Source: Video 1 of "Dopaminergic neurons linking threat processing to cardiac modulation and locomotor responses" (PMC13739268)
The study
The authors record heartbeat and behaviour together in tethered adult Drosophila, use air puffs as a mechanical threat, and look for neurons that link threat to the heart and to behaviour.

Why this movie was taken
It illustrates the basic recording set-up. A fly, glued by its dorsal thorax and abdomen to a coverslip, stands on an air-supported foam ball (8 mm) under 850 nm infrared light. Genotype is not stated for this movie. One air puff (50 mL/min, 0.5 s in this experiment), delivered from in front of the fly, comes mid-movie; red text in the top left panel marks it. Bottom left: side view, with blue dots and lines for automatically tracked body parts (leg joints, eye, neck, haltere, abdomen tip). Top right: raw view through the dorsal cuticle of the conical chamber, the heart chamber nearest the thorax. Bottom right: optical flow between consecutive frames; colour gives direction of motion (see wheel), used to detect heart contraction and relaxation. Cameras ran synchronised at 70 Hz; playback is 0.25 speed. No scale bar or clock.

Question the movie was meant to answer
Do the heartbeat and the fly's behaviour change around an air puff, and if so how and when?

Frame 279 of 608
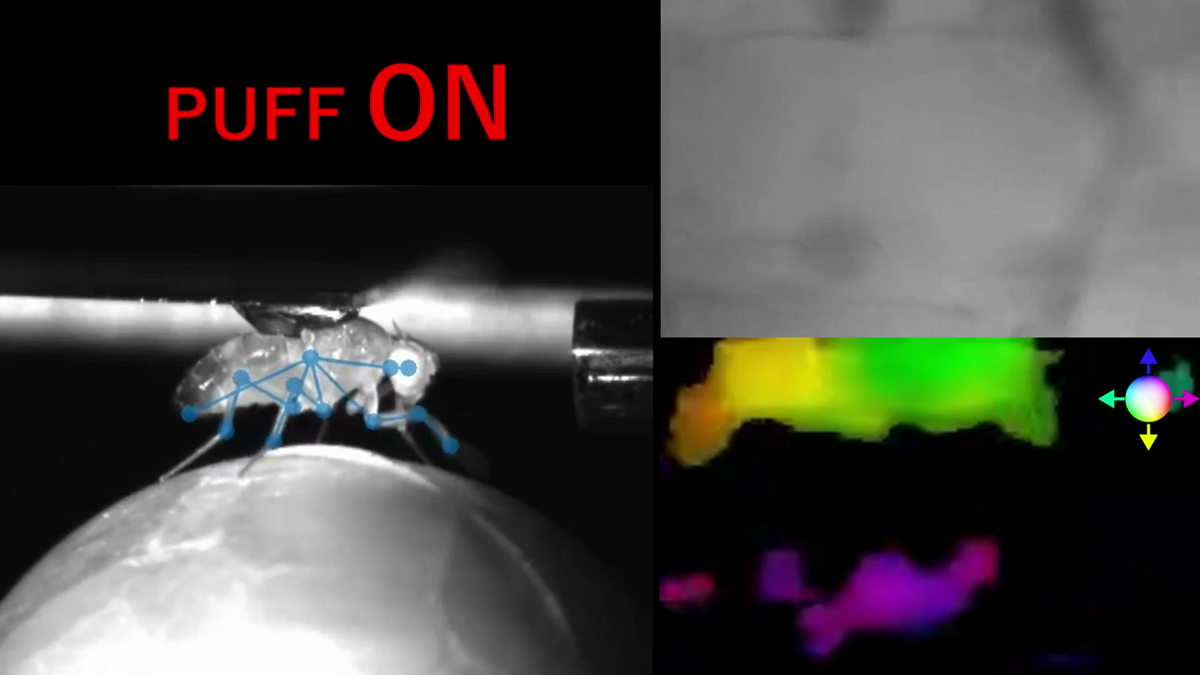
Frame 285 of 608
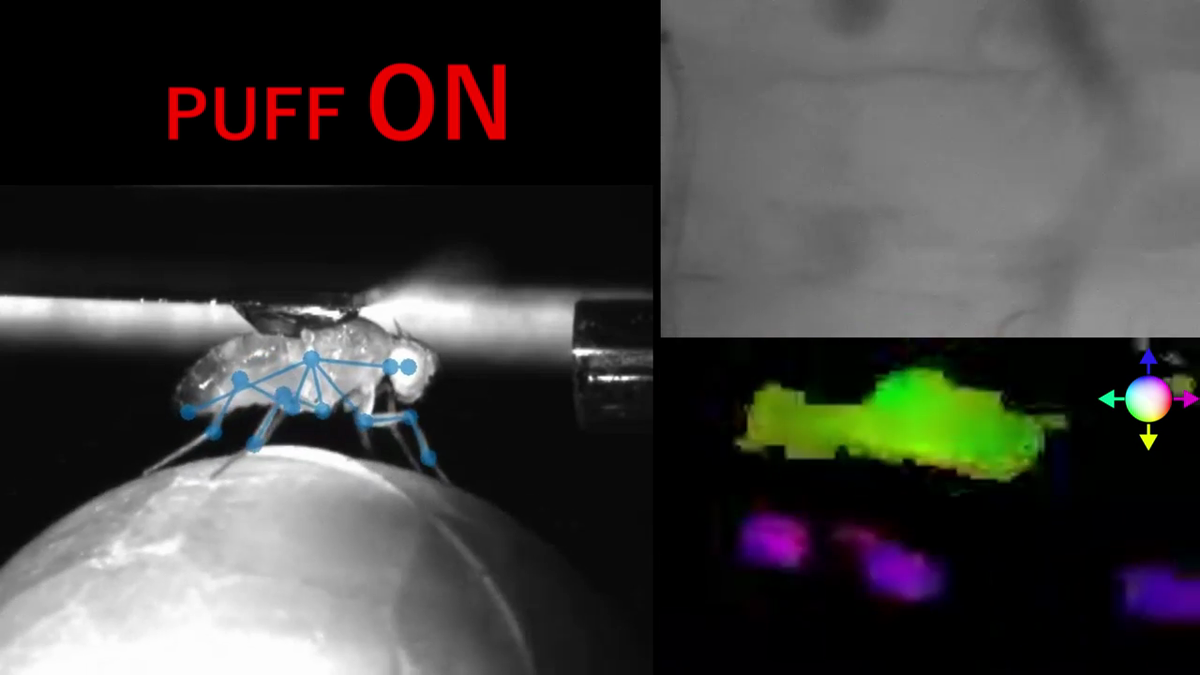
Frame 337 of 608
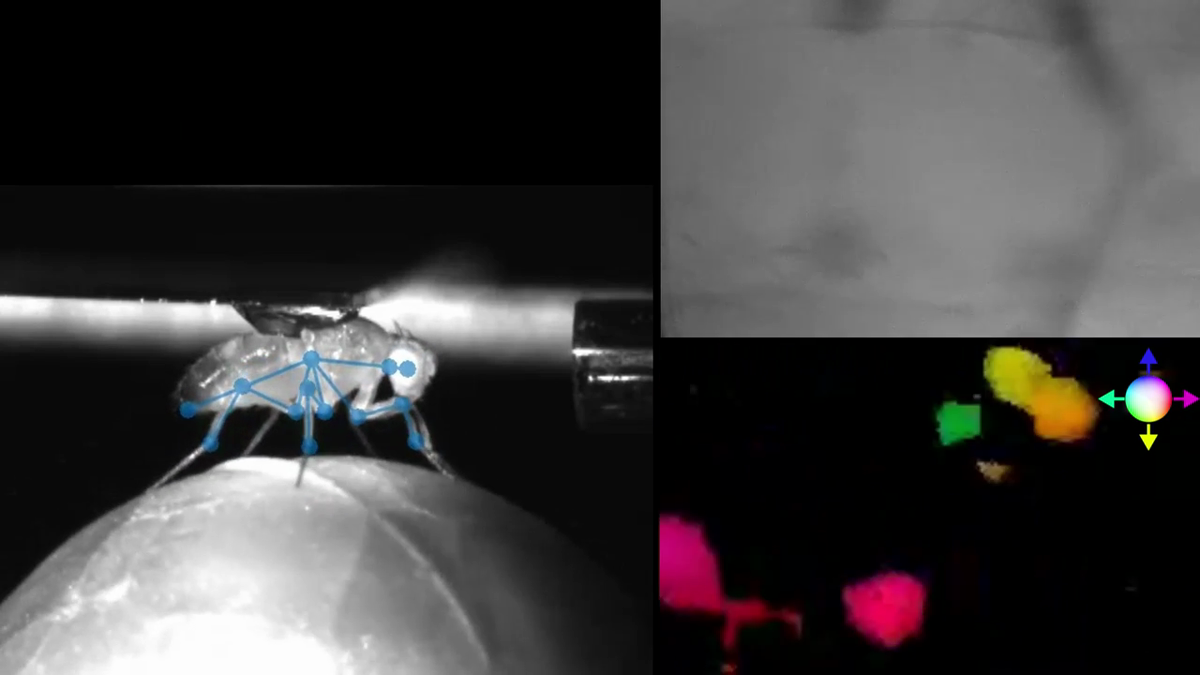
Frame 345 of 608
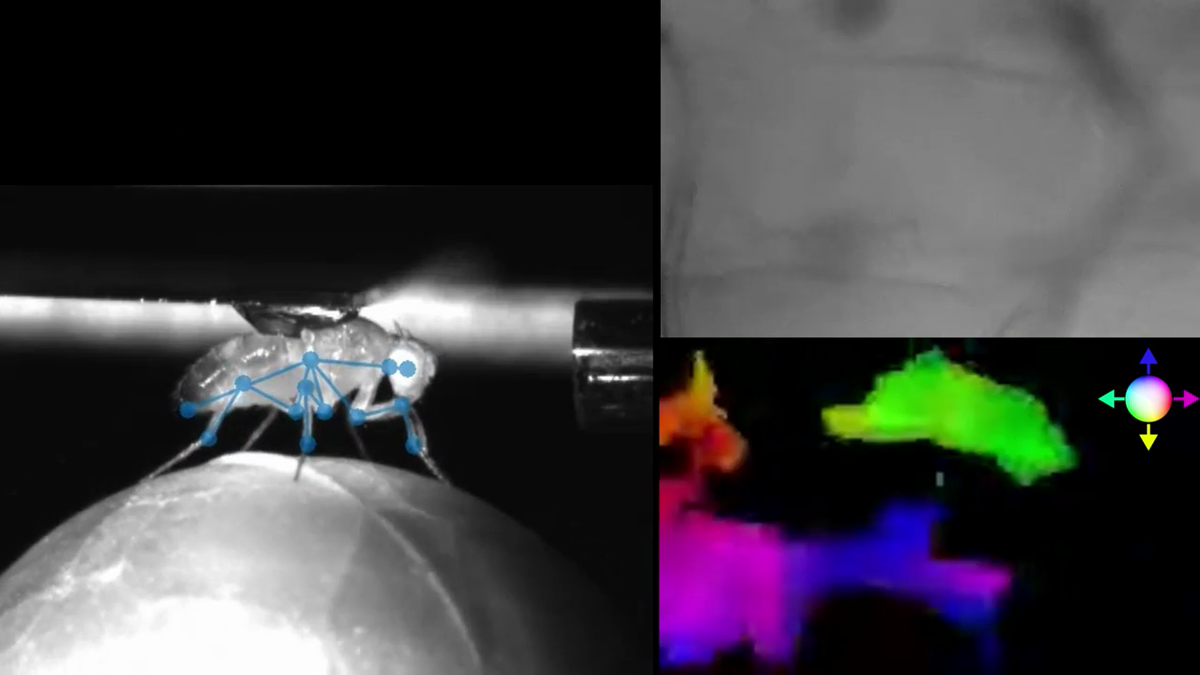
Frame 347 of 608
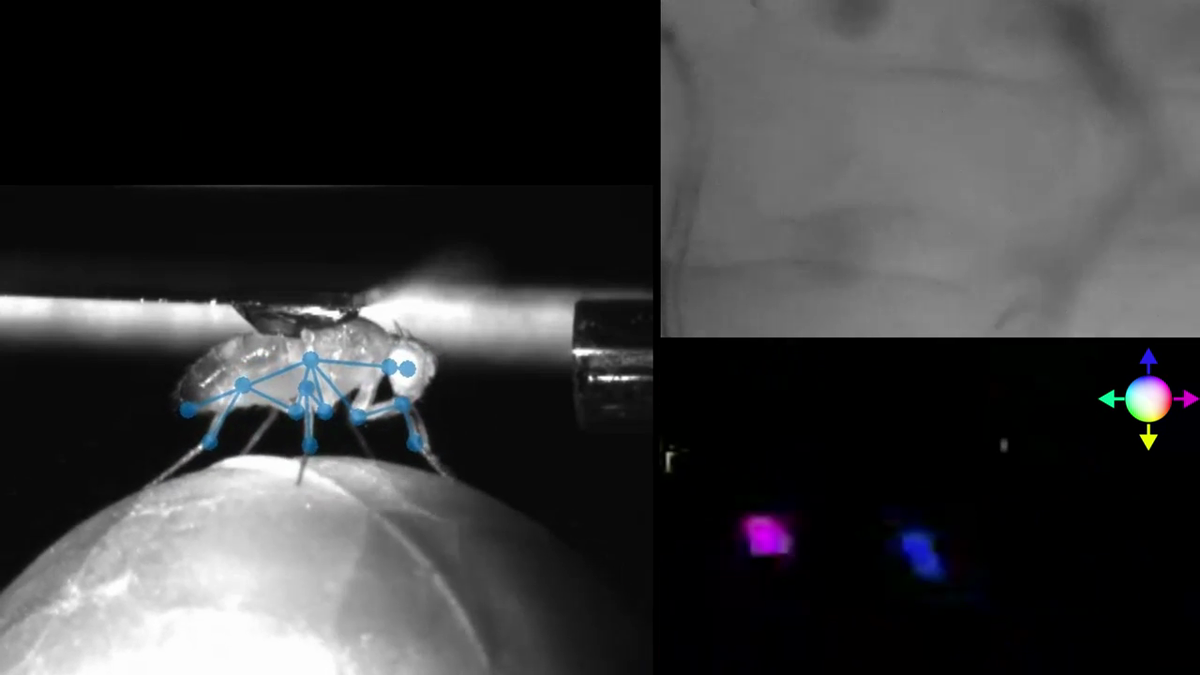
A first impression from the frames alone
The heart makes two on-time beats under the puff, then pauses once in diastole. The two contractions after the puff mark start at baseline spacing (0.20 and 0.22 s). The next onset comes only 0.48 s later, with the chamber wide and almost no wall motion (frames 298, 315, 332). The cardiac change therefore comes after the leg startle and first steps. A direct, fast inhibitory reflex would be expected to delay the first or second beat. A late pause better fits a slower neural or peptidergic route, a signal generated by the movement itself, or the gap at a heartbeat reversal. The heart also changed mode before the puff, so coincidence remains possible. The intervals come from the dense notes; the mechanisms are inference.

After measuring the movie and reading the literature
Air puff pause coincides with heartbeat direction reversal
In the two air-puff movies (two flies, one trial each), the heart's long pauses after the puff mostly fall where the contraction wave switches direction along the heart, but whether the puff causes the switch is not shown.

No puff-free trial was available, so whether the puff causes what follows was not tested. The one partial test, locking of later reversals to the 1 Hz puffs in Video 2, came out negative (p=0.16, 4 onsets).

The long diastole is real. Wall tracking gives intervals of about 0.19-0.22 s for seven beats before and around the puff, one of 0.50 s, then 0.26-0.35 s for seven of seven. The chamber is wide and the wall nearly still during it.

The timing argument is weak. The text appears at frame 243 but the fly first clearly reacts at 259, so one of the two 'on-time' beats began earlier and only one follows. A fast reflex is not excluded. In Video 2 the first interval after the mark is already long, so the order does not repeat.

What is seen is a change of direction. In Video 1, 8 of 8 beats before the pause start on the left of the image and 7 of 7 after it on the right. Wall timing agrees for most beats, with one exception at 375 and one near zero at 279. The first reader named a reversal gap as one of three options; it fits best.

Video 2, from a second fly and another imaging method, agrees. By brightness, 26 of 26 pre-puff beats lead from the left; the first 3 of 3 afterwards lead from the right, then direction alternates (14 of 23 right-leading). Seven of 8 long intervals fall at a switch, as against 1 long interval in 13 without a switch. Yet 3 of 10 switches there, and 2 of 3 in Video 1, bring no long interval, so reversal does not always mean a pause.

Coincidence is a live rival. Video 1 switches twice away from the puff, and randomly timed switches would fall in the response window 26-36% of the time. In Video 4, light on DA-WED neurons flipped 0 of 8 beats. Video 5 could not be scored.

The paper reports the longer diastole, its peak at about 0.2-0.5 s and interval by beat count. Its pipeline counts systolic peaks and I found no mention of direction. No figure could be opened. Spontaneous reversal in intact flies is known (PMC5362267); what remains new is its coincidence with puff-linked pauses in two movies.

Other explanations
1. Slow neural or peptidergic route, inferred from two on-time beats. 1 of those 2 beats began before the visible startle, and in Video 2 the first interval is already long (0.29 s against 0.17-0.21 s). The latency argument is not sound; the route itself is untested. 0.15.
2. Fast inhibitory reflex lengthening diastole (the paper's DA-WED pathway). Not excluded, and may act together with a reversal, or cause it. As pure slowing without direction change it fails in 2 of 2 puff movies. In Video 4, 8 of 8 beats during DA-WED light keep the baseline sign, so that pathway was not seen to reverse the heart. 0.25 as sole account of the pause.
3. Signal produced by the movement. Cannot be separated, as startle precedes the pause. Surgical removal of legs, halteres and wings did not significantly change deceleration in the paper (legend), which speaks against limb feedback. 0.15.
4. Spontaneous reversal coinciding with the puff. Live: chance 0.26-0.36 for Video 1 alone; less likely with Video 2, which had no switch in 27 pre-puff beats. About 0.4-0.5 once selection of display movies is considered (my estimate).
5. Artefact. Pause: rejected, raw wall visible. Direction: three measures in Video 1 and two in Video 2 agree overall, and the reversed beats continue after the startle. 0.05.

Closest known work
Nearest opened: PMC5362267 (eLife 2017, intact adult Drosophila, glued and imaged through the cuticle; read by keyword). Same: anterograde and retrograde epochs with periodic reversal in an intact fly. Different: no threat stimulus in the passages read. It cites Wasserthal 2007 (periodic reversal) and Dulcis & Levine 2005 ('Glutamatergic innervation of the heart initiates retrograde contractions'); only those titles were seen.
PMC13739268 (source, opened): same puff, longer diastole and locomotion; no beat direction found in text.
PMC2944847 (Anopheles, opened by keyword): direction alternates about 19 times per minute, mean periods 3.96 and 2.30 s; no puff. Such short spontaneous periods, if similar in Drosophila, favour coincidence.
PMC7324573 (light-induced bradycardia and arrest in Drosophila; abstract only): no sensory stimulus.
Left as new: reversals accompanying the long intervals after a puff, in two movies. None of my ten searches found this, but they cover openly licensed titles and abstracts only; older insect physiology may contain it.

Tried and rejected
First wall track clipped at its border; replaced. Left columns 110-210 in a check were unreliable because a dark spot overlaps the wall; replaced by fine columns and flow.
Results against my reading: later reversal onsets in Video 2 not locked to assumed 1 Hz puffs (p=0.16; one onset, at 213, follows a pause that began before its puff). 3 of 10 switches in Video 2 and 2 of 3 in Video 1 lack a long interval, and 1 of 8 long intervals lacks a switch. Wall-timing slope for the beat at 375 has the wrong sign and at 279 is near zero. Video 4: 8 of 8 beats in the light keep the baseline sign; 12 of 13 later beats have a weak opposite sign, so no flip is tied to DA-WED light. Video 5: direction score near zero at baseline (mean 0.012), no claim possible; its one long arrest seems to start before the LIGHT ON label, so labels may be offset, which also cautions against the Video 1 label. The Mann-Whitney p=1.5e-6 treats beats of one fly as independent and should not be read as a population result. Video 3 is neuronal imaging and was not opened.

